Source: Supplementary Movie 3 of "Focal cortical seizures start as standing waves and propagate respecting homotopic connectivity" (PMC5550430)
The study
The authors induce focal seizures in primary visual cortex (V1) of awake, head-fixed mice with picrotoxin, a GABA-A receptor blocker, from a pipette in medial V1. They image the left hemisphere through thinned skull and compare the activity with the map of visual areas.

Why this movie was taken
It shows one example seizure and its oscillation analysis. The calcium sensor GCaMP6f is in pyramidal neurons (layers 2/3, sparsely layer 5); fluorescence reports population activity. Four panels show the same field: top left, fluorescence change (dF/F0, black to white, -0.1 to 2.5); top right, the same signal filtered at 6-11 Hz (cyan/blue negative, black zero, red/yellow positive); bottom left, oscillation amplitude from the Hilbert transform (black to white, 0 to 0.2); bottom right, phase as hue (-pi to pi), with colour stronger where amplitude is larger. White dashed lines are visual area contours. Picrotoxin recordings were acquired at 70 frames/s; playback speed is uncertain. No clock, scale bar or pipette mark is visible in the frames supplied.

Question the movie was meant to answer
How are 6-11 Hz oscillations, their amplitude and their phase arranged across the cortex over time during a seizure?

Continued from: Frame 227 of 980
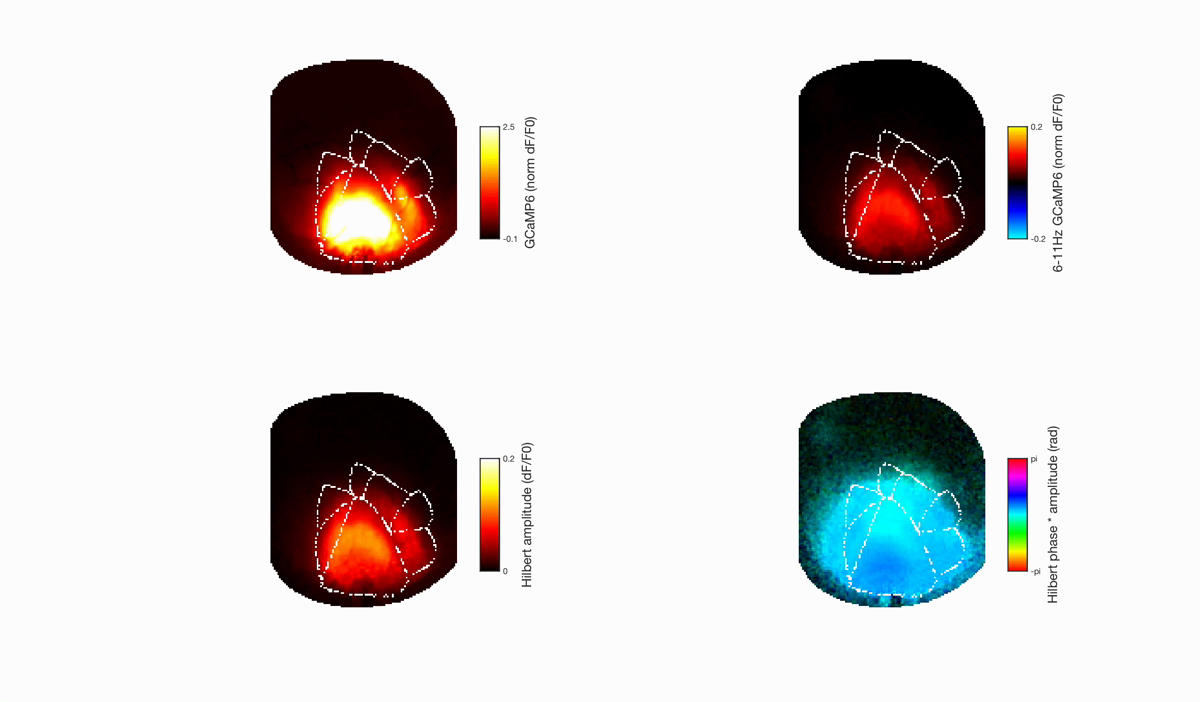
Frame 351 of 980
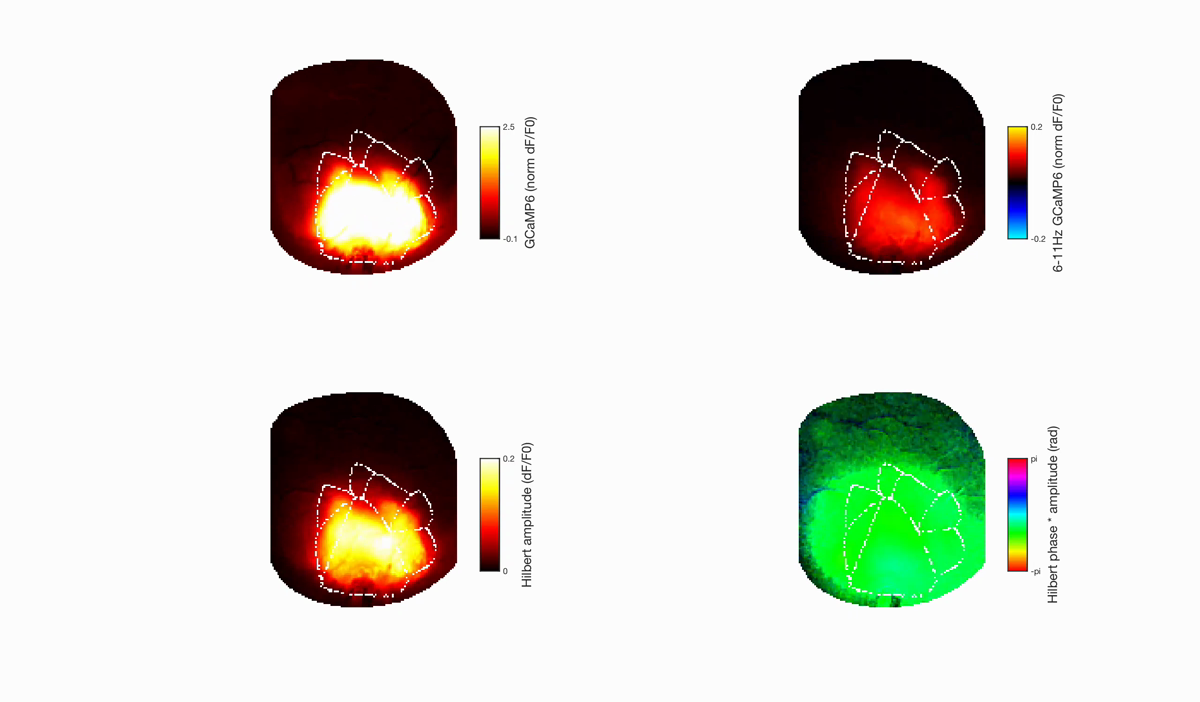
V1 pyramidal neurons and the flanking visual areas settle into a stronger, faster shared rhythm, about 10 Hz, as the seizure broadens. V1's amplitude grows from roughly 0.1 to near 0.2, and the flanking areas approach that strength. LM's separate calcium patch more than doubles in brightness, climbing in steps with each burst until it nearly merges with V1 and the dimmer gap closes. Axonal drive from V1 and sideways spread probably both contribute, although scattered light could help fill the gap.

Posterior V1 leads anterior V1 slightly, by roughly a tenth of a cycle, and the lateral areas usually lead too. At frame 309, as the filtered signal rises, posterior V1 is already positive while anterior V1 is still negative. The lead lasts many cycles at strong amplitude, so it is a real timing gradient of about 10 ms. Posterior V1 could recruit the rest in each cycle, or simply burst a little earlier because its recurrent excitation is strongest.

Anterior cortex shows only a faint rise and weak phase, with vessels visible, so scattered light, blood or movement may contribute.

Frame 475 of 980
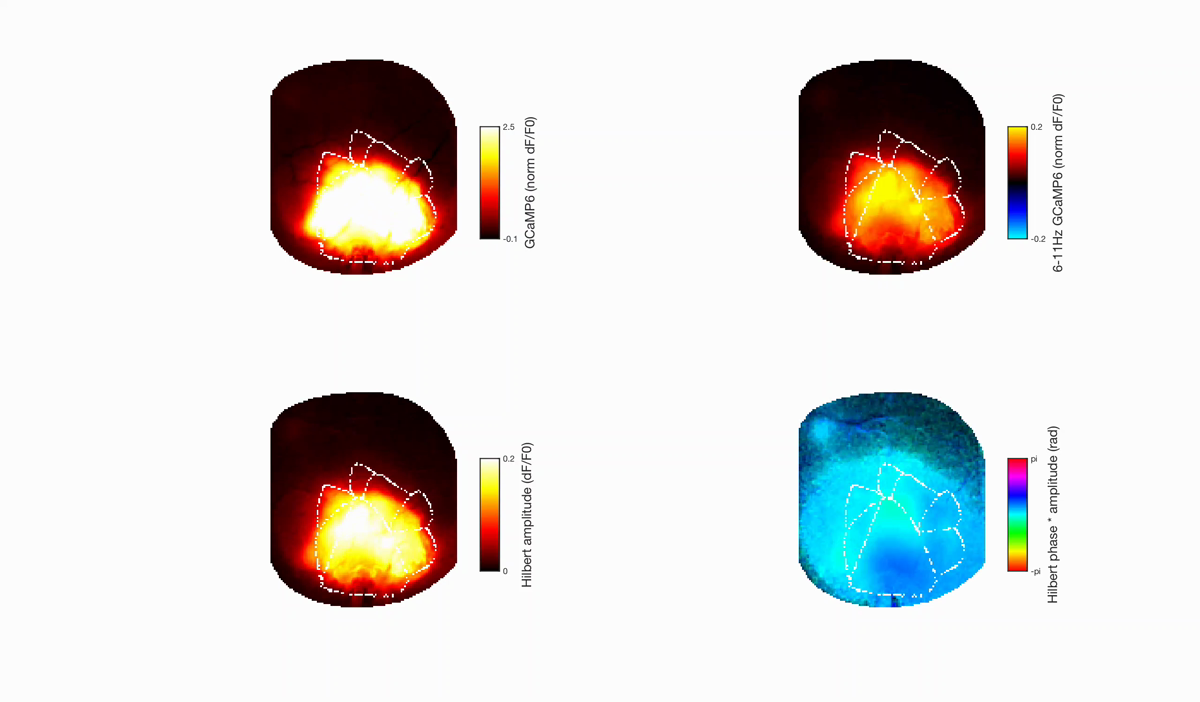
V1 pyramidal neurons sustain the seizure while the strongest 6-11 Hz firing shifts from mid and posterior V1 toward anterior V1. Amplitude first weakens, then regains roughly 0.2 with its maximum nearer the anterior apex, as raw calcium spreads over that apex and toward the flank opposite the brighter visual areas. Neighbouring circuits are probably being entrained more strongly as the seizure broadens.

Posterior V1 remains ahead at each sampled moment, past its peak in the current frame while anterior V1 is at or near it. This supports a stable timing gradient, though it cannot separate a faster local rhythm from delayed recruitment. The flanking areas stay almost in step.

A small patch of far-anterior cortex, beyond the mapped areas, now oscillates weakly with nearly V1's phase. Because it is compact and separated by weaker cortex, long-range connections probably recruit it, directly or through relays, so my earlier explanation by scattered light, blood or movement is less likely for this patch.

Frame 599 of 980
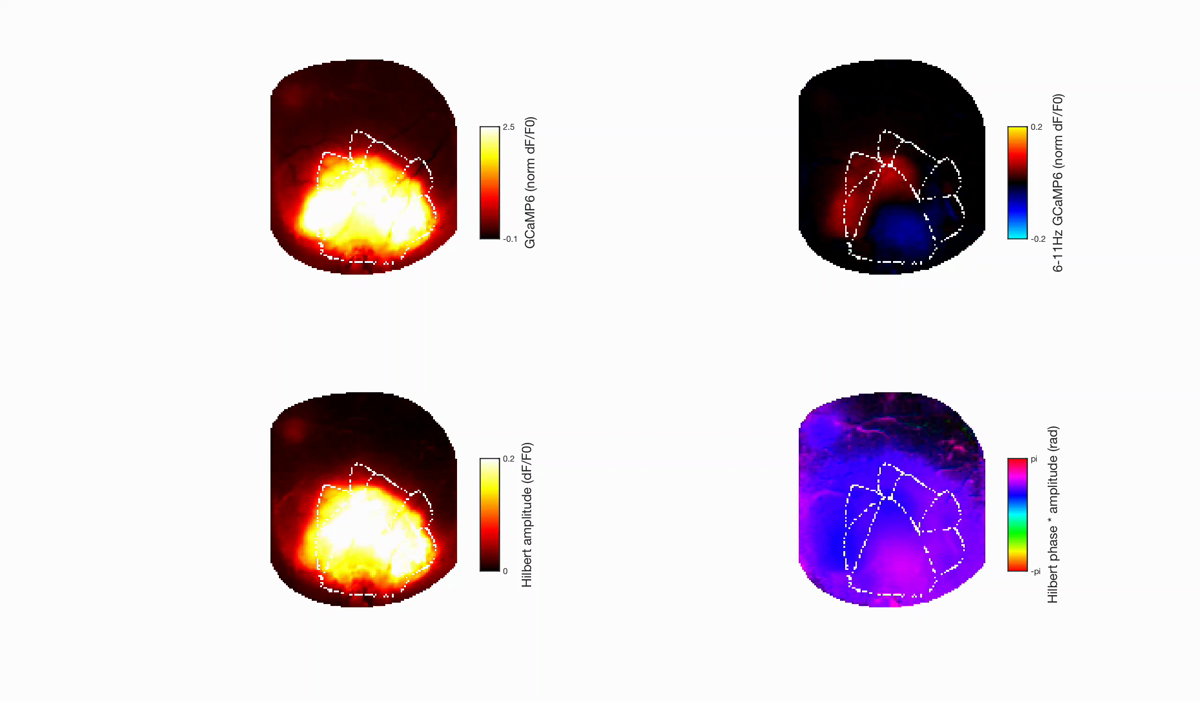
V1 and the flanking visual areas are now locked into a broad, strong 6-11 Hz rhythm that has slowed from about 10 Hz to 8.6 Hz. Amplitude reaches the top of its range across most of V1 and into cortex on both sides. Posterior V1 leads by roughly a tenth of a cycle, while anterior V1 and the medial flank trail. Near a zero crossing, that small lead gives posterior and anterior V1 opposite signs, which reverse between frames 578 and 599; they are not half a cycle apart. Excitation arriving late from posterior V1 or earlier local bursting could each produce this.

The seizure now invades the medial flank, where dF/F0 doubles from about 0.9 to 1.7. Central V1 slips below the display ceiling only in the troughs, and its peaks stay near it, so I see no clear easing in the core. The slower rhythm may mean that cells need longer to recover between bursts, for example through potassium currents or synaptic depression.

The far-anterior patch strengthens slightly and follows close to V1's phase, supporting long-range recruitment.

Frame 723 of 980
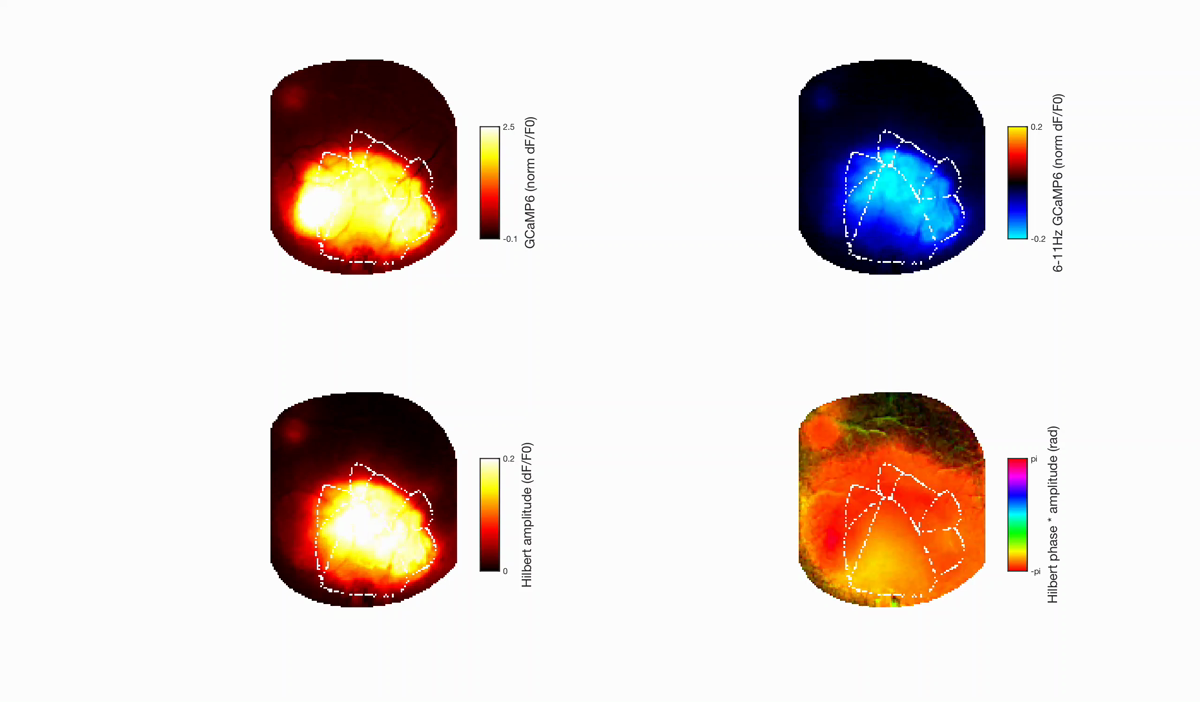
The seizure changes from near-continuous discharge into bursts separated by pauses. The 6-11 Hz rhythm slows to about 7 Hz, and calcium in V1 falls to 1.8-1.9 at frames 675, 695 and 715, deeper than an ordinary trough, before climbing back within a few frames. LM, the medial flank and the far-anterior patch fall and recover at the same times, so the whole network pauses together. Oscillation amplitude is therefore no longer steady: it dips around each pause and recovers. In other seizures such bursts form the clonic phase, which slows before ending [PMC9377802]; rising potassium currents and synaptic depression probably make the cells harder to re-ignite.

After the pause at frame 715, calcium recovers first in posterior V1, then in anterior V1 and LM, and last in the medial flank, consistent with posterior V1 restarting the others. It still leads by nearly a tenth of a cycle.

The medial flank reaches the highest calcium in the field, yet its fast swings weaken and the strong oscillation pulls back toward V1. Its neurons probably fire more continuously within each burst, though saturation could flatten the swings.

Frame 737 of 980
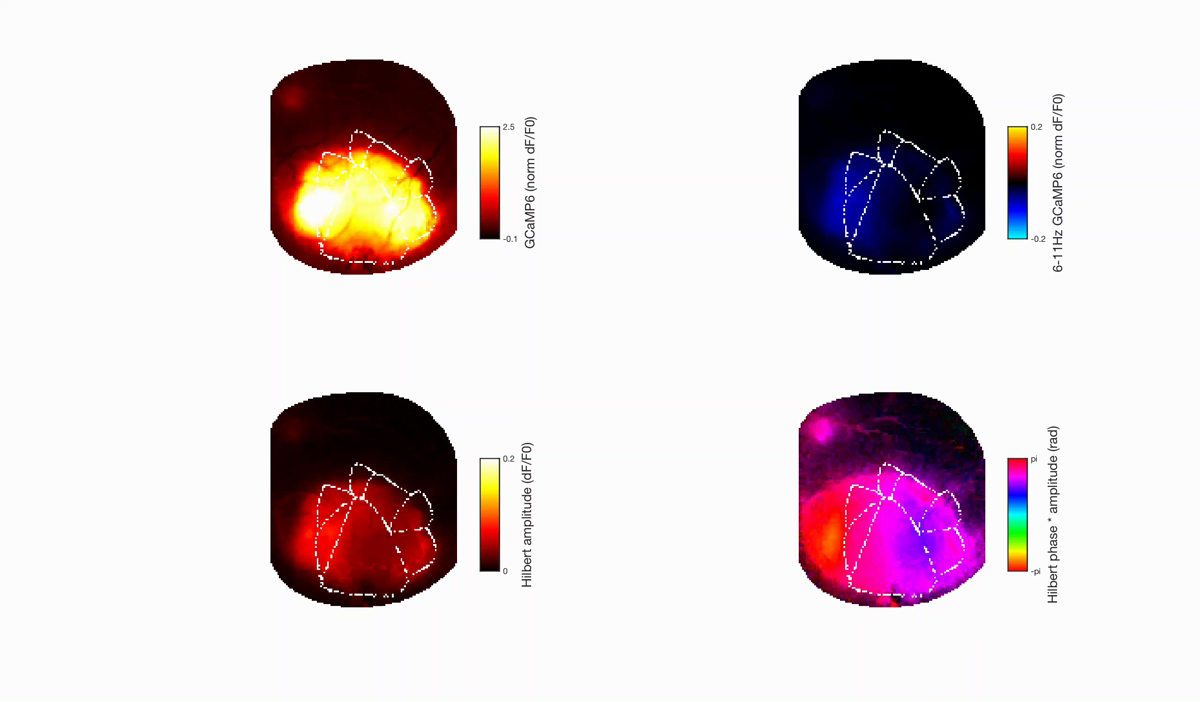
V1 and the lateral areas keep bursting, although their 6-11 Hz amplitude drops from near 0.2 to roughly 0.05. The calcium does not show a matching loss of rhythm: in anterior V1 it swings from about 2.4 down to 2.0 and back to 2.4, as widely as before, with about 10 frames, or 7 Hz, between peaks. Intervals are lengthening and pauses interrupt the train, so the bursts fit the filter band less well and the filter cancels swings that are still present. I would therefore not read this as neurons firing out of step.

The medial flank seems to break away: its filtered signal nearly vanishes around frame 729, then reappears about a quarter cycle ahead of V1. Its calcium is at the display ceiling, but at the flank's edge, which is not clipped, it shows the same dip near frame 730, only shallower. Nearly continuous firing with small swings explains the unstable phase without a separate local rhythm.

Posterior V1's lead shrinks to almost nothing as amplitude falls, so that lead cannot be judged here. The far-anterior patch stays close to V1's phase.

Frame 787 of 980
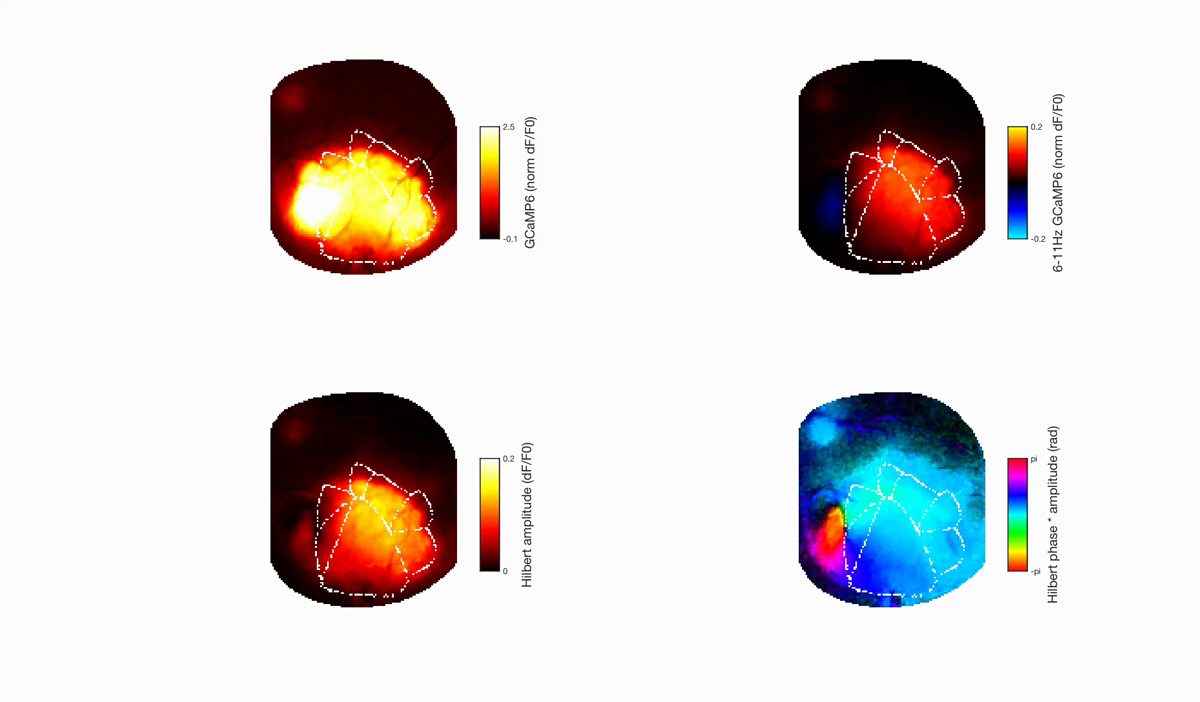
V1, LM and the medial flank twice fall quiet together and twice re-ignite. V1 calcium drops from about 2.4 to 1.6 at frame 745 and to 1.4 at frame 775, about 0.43 s apart at 70 frames/s, a longer interval than before. Each fall decays with a time constant of roughly 0.35 s, fitting GCaMP6f clearing once firing nearly stops. Adaptation and synaptic depression probably silence the network until recurrent excitation can start another burst, which carries two or three 6-11 Hz cycles.

The restart site changes. After frame 745 mid and posterior V1 recover slightly earlier than the flanks. After frame 775 anterior V1 and its anterolateral border jump first, while posterior V1 and the medial flank are still at their minimum.

The medial flank appears to run through the whole cycle relative to V1, but its filtered signal is strongest at the shared pauses and almost absent within bursts. Its phase therefore mostly reflects the edges of the pauses, and does not show that it slips out of step. The far-anterior patch pauses and recovers with V1, consistent with long-range recruitment.

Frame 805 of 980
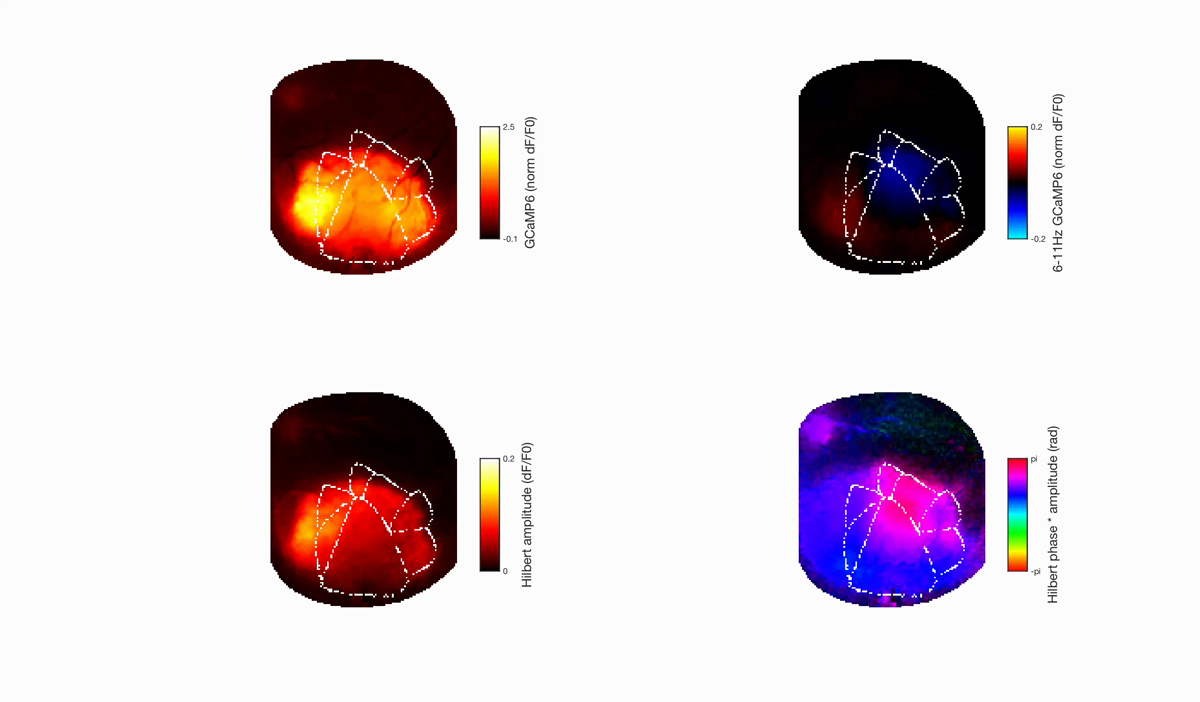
The seizure discharge pauses again across V1, LM and the medial flank. V1 gives one more swing, then calcium falls from about 2.2 at frame 795 to 1.4 by frame 805, and the filtered signal is too small to explain that drop as an ordinary trough. The far-anterior patch fades in step. The fall has the same time constant as the previous pauses, just under 0.4 s, so it looks like another network-wide lull, probably from synaptic depression and potassium currents, and does not by itself show that the seizure is ending. Calcium is still well raised.

The medial flank's apparent half-cycle gap from V1 closes near frame 799, where both share a trough, and its amplitude reaches roughly 0.1. The closing coincides with the shared fall in calcium, so it marks a pause imposed on both regions more than two rhythms drifting back into step.

By frame 805 anterior V1 leads posterior V1, LM and the medial flank by about 0.15-0.2 of a cycle, reversing the usual order. Amplitude is low, but the order agrees with anterior V1 having started the last burst.

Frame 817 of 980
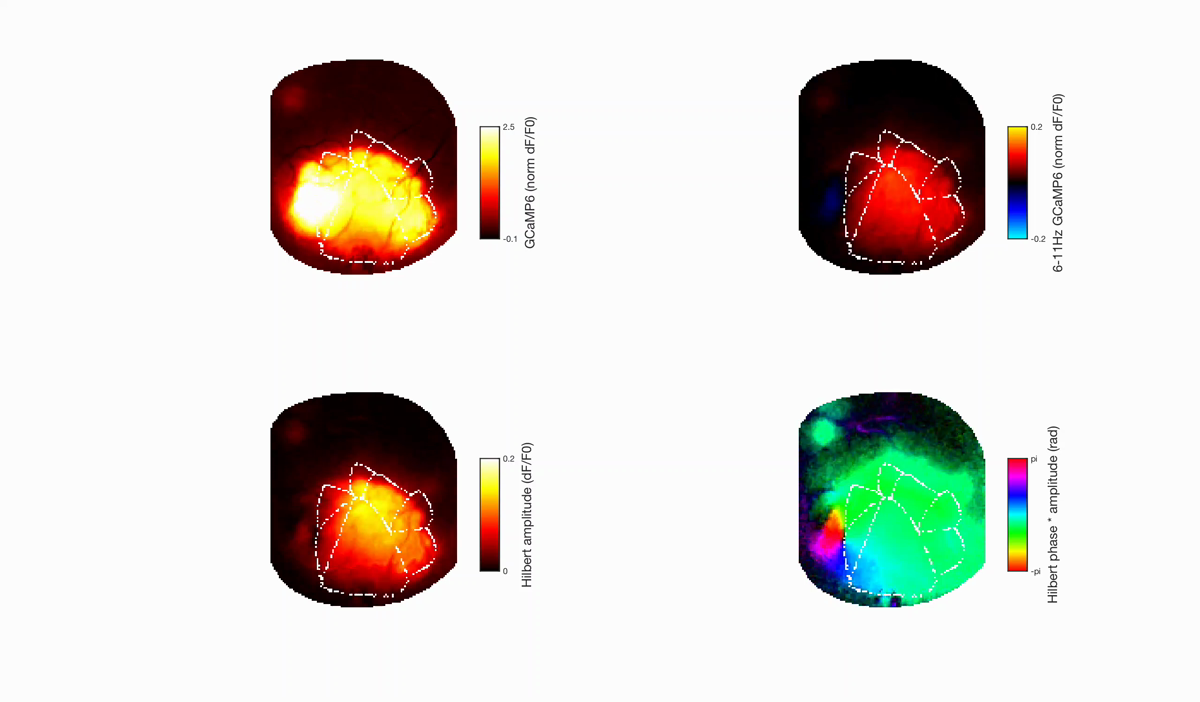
V1, LM and the medial flank re-ignite together after a pause that bottoms at frame 807, about 0.46 s after the previous one. Calcium jumps within two to four frames, and 6-11 Hz amplitude recovers from roughly 0.07 to 0.15, strongest in mid-to-anterior V1. Recurrent excitation probably rebuilds once adaptation and synaptic depression have partly worn off.

The burst again starts in anterior V1 and its anterolateral border, which complete about 80% of their rise by frame 809, while LM, posterior V1 and the medial flank are near half. Anterior V1 has therefore taken over the restart from posterior V1, perhaps because posterior V1, active longest, recovers more slowly. That also explains why posterior V1 first lags before returning slightly ahead within the burst.

The medial flank soon passes the display ceiling, where its fast swings collapse and its phase drifts to nearly half a cycle from V1. It rose with V1, so I read this as continuous firing or a flattened signal, and I would not call the steep phase pattern there a rotating wave or a separate rhythm. The far-anterior patch keeps following V1.

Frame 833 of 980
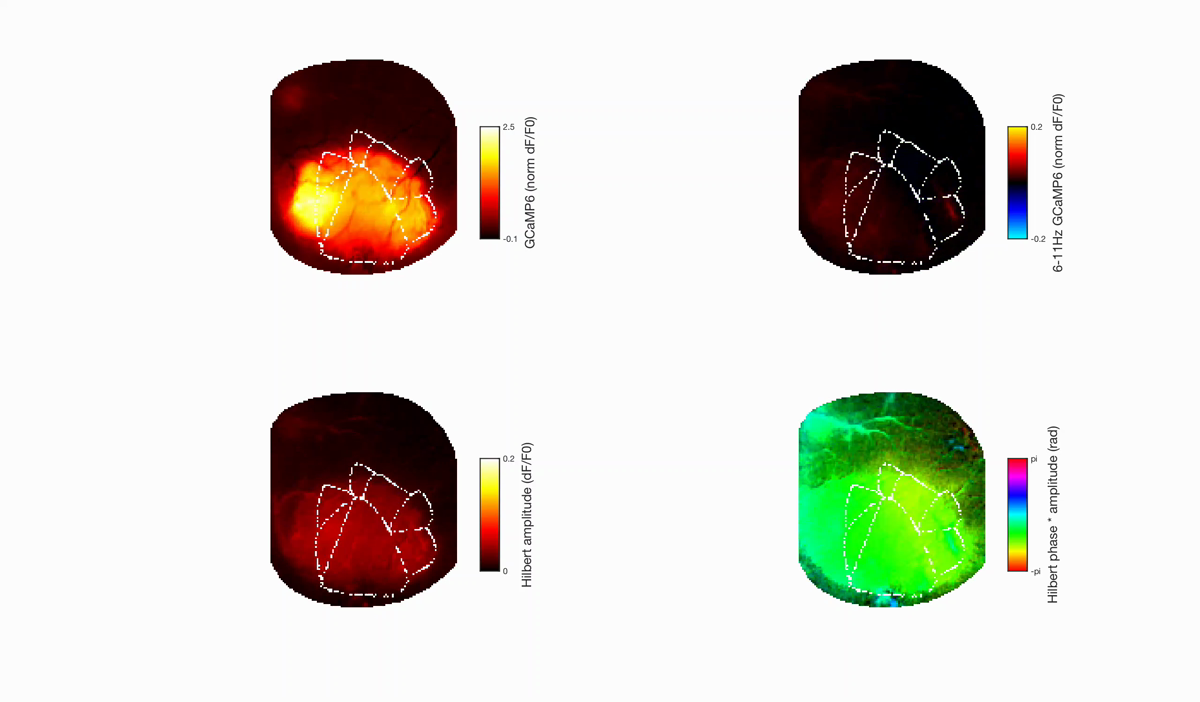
V1 and both flanks finish their burst and fall into another shared decline. V1 makes one shallow swing, dipping at frame 823 and recovering by 825, and from about frame 827 calcium drops in all three regions. The 6-11 Hz amplitude shrinks from about 0.15 to roughly 0.05, and the filtered signal is too near zero to explain the drop as a rhythmic trough. Synaptic depression and potassium currents probably weaken recurrent drive. The start of this fall looks like the earlier pauses, so it is not yet termination.

The medial flank's phase returns from nearly half a cycle off to about a sixth of a cycle ahead by frame 825, then closer still. Its calcium had been at the display ceiling with almost no fast swing, so this return mainly marks the shared fall. By frame 833 phase runs smoothly from this flank, ahead, to anterior V1, behind.

The far-anterior patch dims as V1 does, from about 0.35 to 0.26, so it still follows V1's activity. Its filtered phase drifts ahead, but vessel-shaped traces nearby suggest blood or movement contributes to that faint signal.

